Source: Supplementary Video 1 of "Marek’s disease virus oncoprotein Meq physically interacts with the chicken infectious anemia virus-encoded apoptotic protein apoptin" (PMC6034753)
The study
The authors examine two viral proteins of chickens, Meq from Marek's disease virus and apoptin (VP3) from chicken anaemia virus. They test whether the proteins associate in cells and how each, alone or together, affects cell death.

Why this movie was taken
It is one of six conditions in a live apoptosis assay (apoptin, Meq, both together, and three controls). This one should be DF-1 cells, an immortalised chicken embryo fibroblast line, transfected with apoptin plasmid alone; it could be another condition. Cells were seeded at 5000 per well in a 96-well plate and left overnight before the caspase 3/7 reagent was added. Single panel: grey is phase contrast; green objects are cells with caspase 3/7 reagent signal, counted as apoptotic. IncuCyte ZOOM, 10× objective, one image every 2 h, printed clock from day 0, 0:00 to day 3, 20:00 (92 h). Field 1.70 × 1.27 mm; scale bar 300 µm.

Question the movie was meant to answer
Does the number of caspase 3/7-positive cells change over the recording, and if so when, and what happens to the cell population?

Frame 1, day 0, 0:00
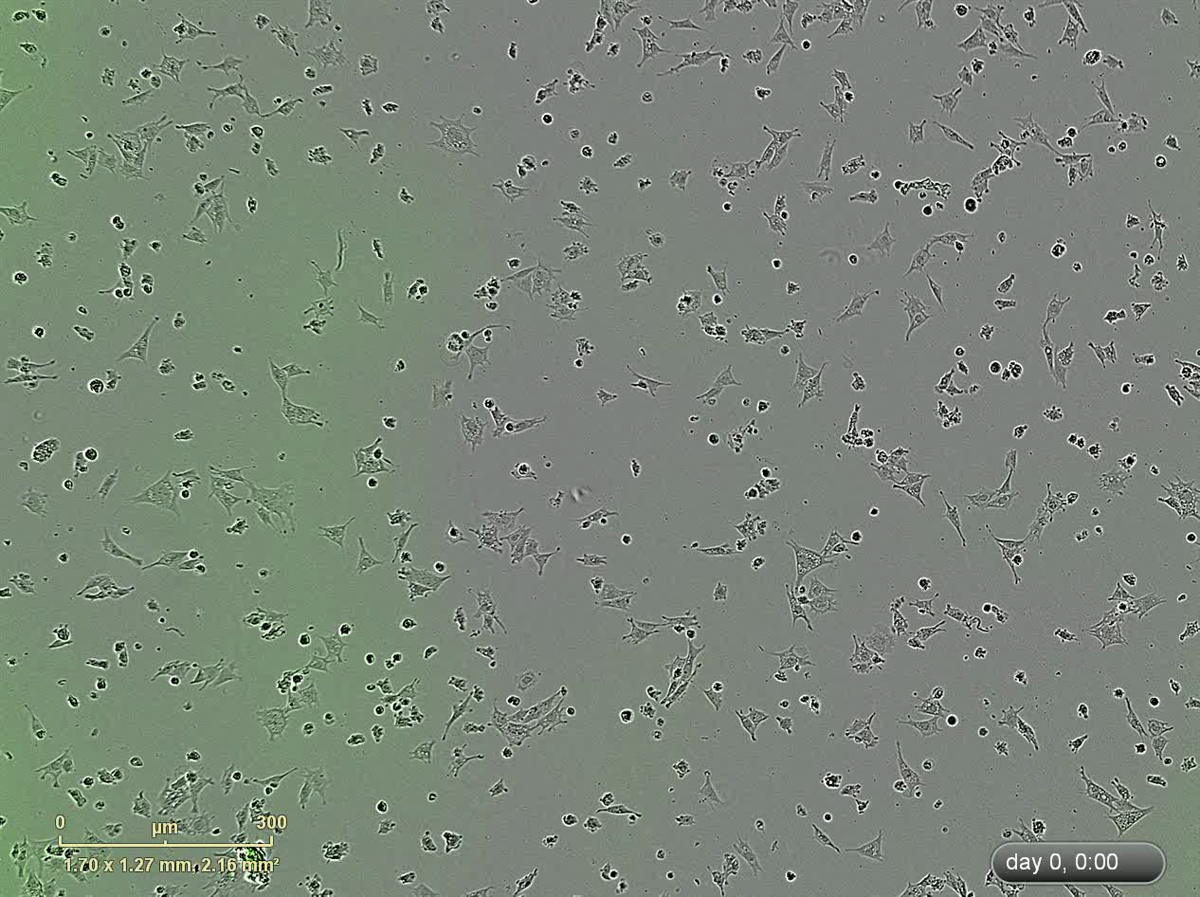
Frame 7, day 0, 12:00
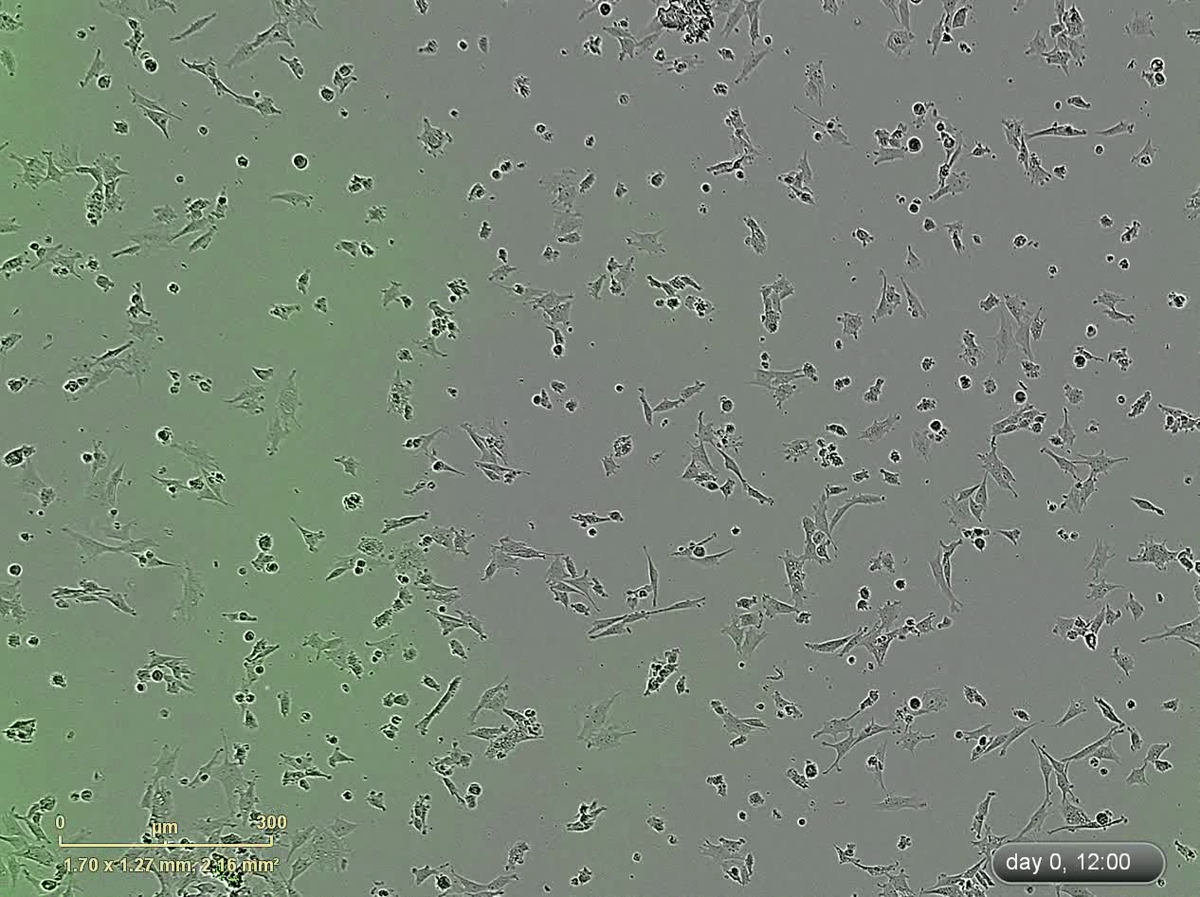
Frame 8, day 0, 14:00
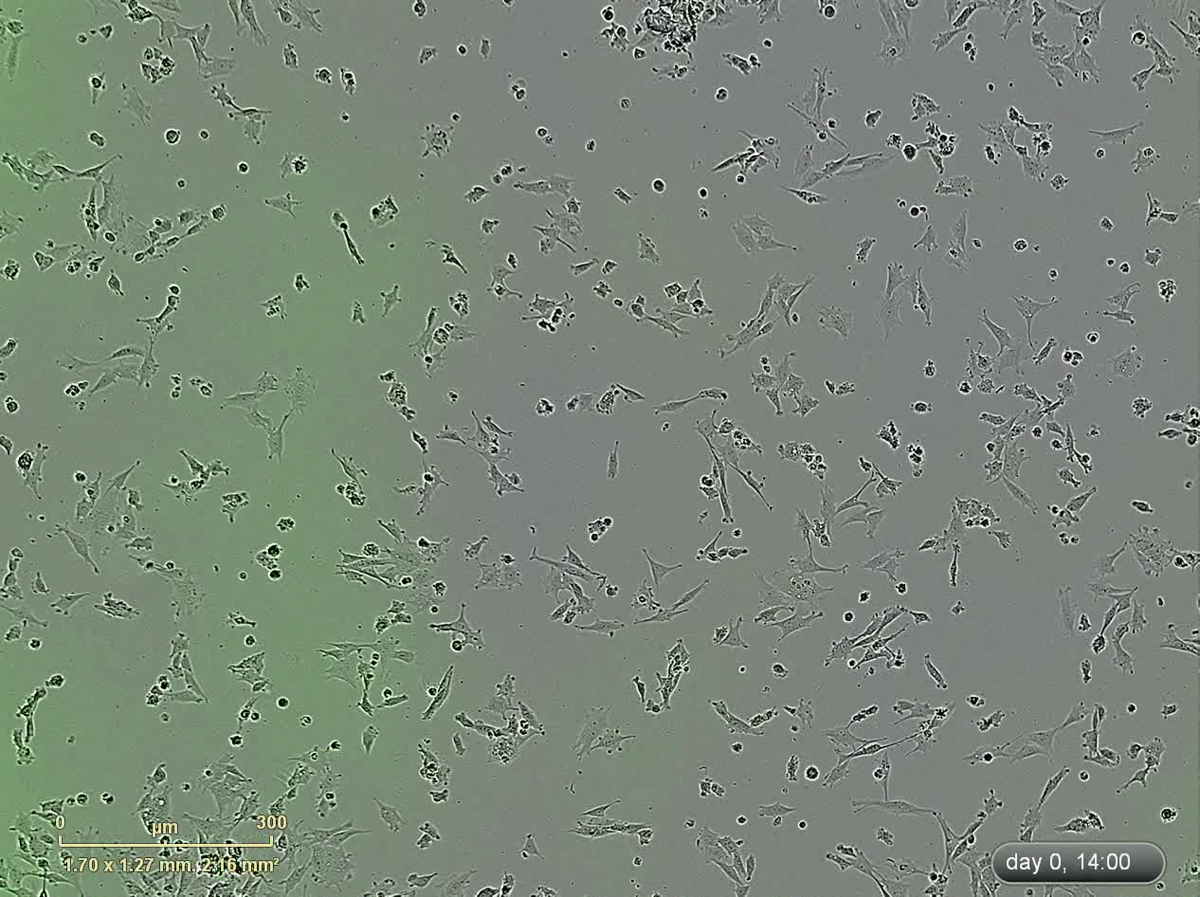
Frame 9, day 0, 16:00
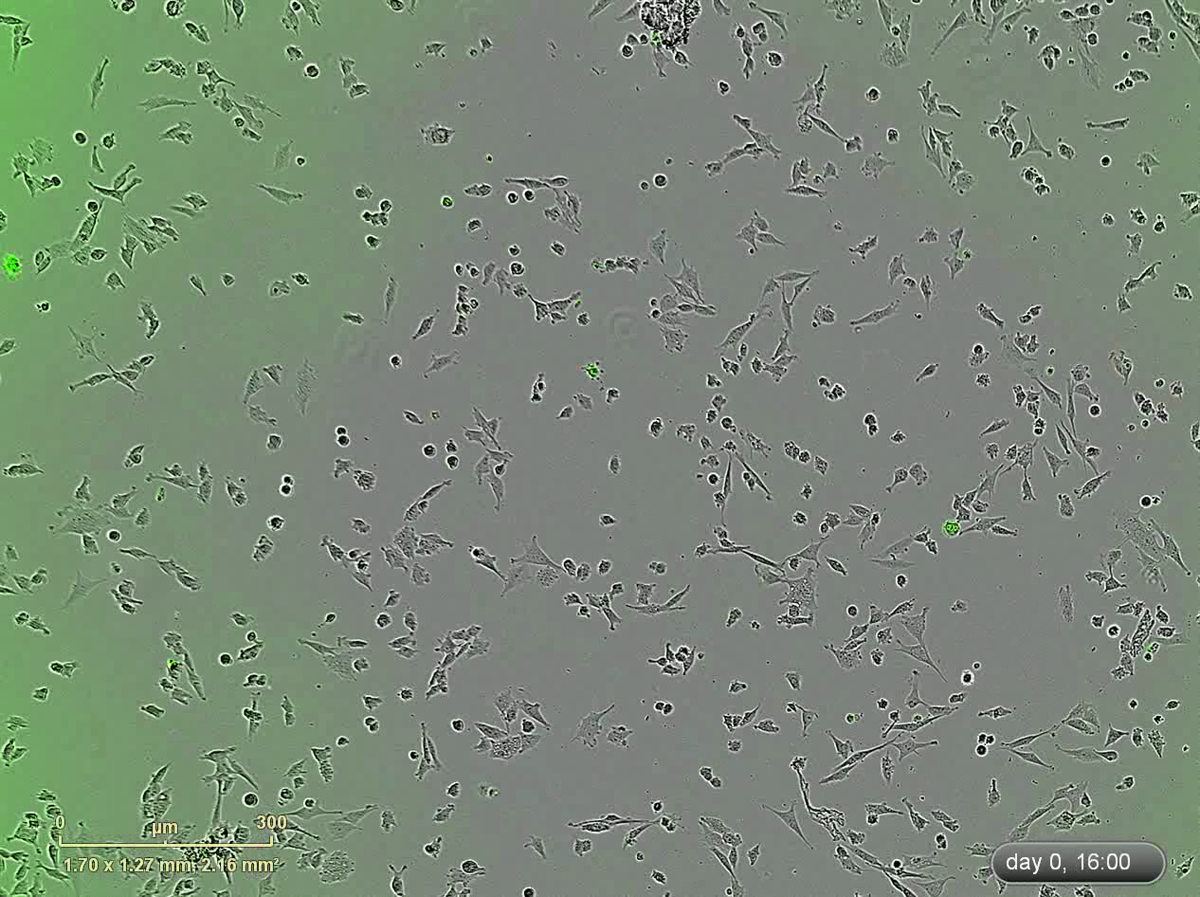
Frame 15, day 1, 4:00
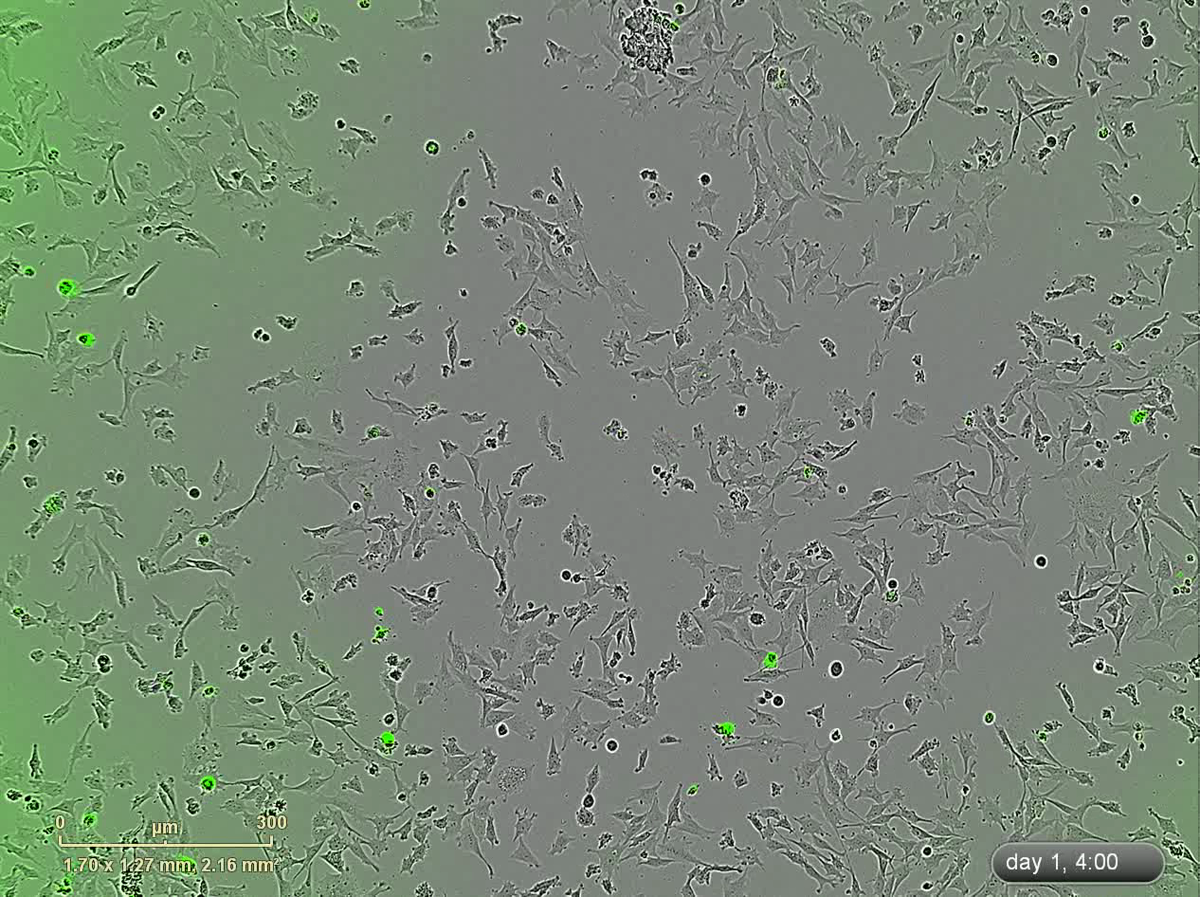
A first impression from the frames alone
A stationary thin, flat cell contracts over about 16 h, rounds up and then carries caspase signal. Frames: at day 0, 0:00-6:00 a broad, thin, granular cell sits at this spot. From 10:00 to 16:00 a smaller, spiny cell occupies it, at 18:00 a smooth round dark cell, and by 20:00 a round cell with a weak positive rim. Neighbours move and regroup while this site barely shifts. Inference: if it is one cell, loss of motility and slow retraction precede detectable caspase activity by many hours, giving a morphological early warning of death. The reagent probably arrived only near 16:00, so earlier caspase activity cannot be excluded.

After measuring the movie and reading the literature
One stationary cell shrinks, rounds, then turns caspase-positive
One isolated chicken fibroblast stayed put, shrank at about 8 hours, rounded up by 18 hours and showed the caspase death signal by 20 hours, but only about three of 47 newly positive cells in this movie had stayed put as spread cells beforehand, so this is no general early warning.

The early-warning reading fails its most relevant available test. Back-tracking all 47 new caspase-positive cells in frames 10-20 of this movie by eye, 2 clear and 1 probable had been spread cells holding one site for about 12 h or more. Many others came from sites empty or used by moving cells a few hours earlier. Sites of positives and of matched round negatives were occupied equally often (28% of 47, 28% of 188). Site similarity was slightly higher for positives here (p = 0.01, confounded by empty sites) but not in two control wells. True cell-by-cell speed scoring could not be done at 2 h sampling.

The described cell itself is real. It is one cell: no gap, no second spread cell near it until 30 h. After correction for stage jitter its centre drifts about 20 um in 10 h, then hardly moves. It is broad for 6 h, shrinks between 6 and 8 h, stays spiny until 16 h and is round at 18 h. Green is absent through 18 h, and at 20 h exceeds ten times local noise.

Its timing is compromised. No well shows green cells before 16 h, when background and green objects rise together in reagent wells only; the paper's curve has the same step. Caspase activity before that is invisible. All six wells, the reagent-free one included, also contract for one frame at 16 h, just before this cell rounds. A nearby cell was already green at 16 h, so detectable signal did follow rounding, by 0-4 h.

A second cell (336,80) helps: it stayed compact, spiny and in place from 20 to 32 h with reagent present, then was round and green at 34 h. It lacked the broad flat phase and had been round and elsewhere before. Against this, another stationary cell contracted and rounded but stayed negative to 28 h, and only 5 of 103 round negatives at 18 h had green nearby in the next two frames (1.1 by chance). The two sparse transfected wells gave no such sequence (0 of 54; 1 of 57 stationary, not green).

Cause is untested. Transfected cells are unmarked, so nothing links this to apoptin. The source paper counts green objects only. Single cells shrinking hours before caspase 3/7 is known, with poor timing correlation (PMC2956638); mitotic rounding before caspase-dependent death is a known alternative (PMC3899331).

Conclusion: a well-resolved but ordinary single-cell death, with one partial parallel; no general warning sign is established.

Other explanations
1) Disturbance-triggered rounding (0.4 as contributor, compatible with the main reading). FOR: at frame 9 all six wells, reagent-free control included, contract for one frame with more round dark objects (frames 8, 9, 10: main 147, 183, 112; negative control 100, 222, 96; reagent-only 86, 242, 122). This cell and 453,39 round one frame later. AGAINST: most cells re-spread by frame 10; this cell shrank 8 h earlier; 336,80 rounded and lit at 34 h without such an event.
2) Caspase active earlier but unseen (not excluded before 14 h). No green appears before 16 h. Less likely at 16 h, when a nearby cell was green and this one was not, though dye lag could matter. 336,80 weakens it in general, not for this cell.
3) One cell leaves and another settles (0.03): no gap, no second spread cell; weakest step is 9->10, with about 2 px registered offset.
4) Mitotic rounding, then death (0.1): smooth bright-haloed body at frame 10; no nuclear marker.
5) Focus or compression artefact: rejected; neighbours are sharp and green exceeds 10 ring SD.

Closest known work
Nearest: PMC2956638 (opened). SAME: single cells followed for shape and caspase-3/7; shrinkage and process retraction precede significant caspase activation (23 cells; caspase onset in 32 cells 9.2 +/- 3.6 h, Ca peak 2 +/- 1.7 h); shrinkage time correlates poorly with caspase time (r = 0.06); some control cells shrink spontaneously. DIFFERENT: retinal line, pressure stimulus, 5 min imaging, reporter present. What is left as new is only one or two examples in a motile chicken fibroblast line, plus site-holding beforehand, which is not shown to be predictive.
PMC3899331 (opened): prolonged mitotic rounding before caspase-3-dependent death in Vpr-expressing HeLa; SAME rounding then death, DIFFERENT nuclear cell-cycle marker (rival 4).
PMC10563152 (opened): label-free apoptotic-body detection, calling Annexin-V late; not stationary shrinkage.
PMC6994697, PMC4683324: abstracts only. Searches on motility loss before apoptosis and on apoptin or chicken-cell live imaging gave no direct match.

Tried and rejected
Two-cell replacement: rejected on every frame. Slow continuous contraction: rejected for a step, plateau and rounding. Stationarity as a general precursor: not supported (2 clear plus 1 probable of 47; occupancy 28% against 28%; no difference in two control wells). The one result in its favour, site similarity p = 0.01 in this movie, is reported but confounded by empty sites and uncorrected for three wells. Roundness as predictor: weak small excesses in most frames and wells, one below chance. Of the other three sites flagged stationary, one stayed negative and two are moving or regrouping cells. Failed measurements: debris in the area mask; first population-cover script crashed and was redone; the automatic mask for 336,80 failed in frames 7-10 and 16-20, so those were read by eye. Unresolved: the spread cell around the green body from frame 16 may be a neighbour beneath it or re-spreading.

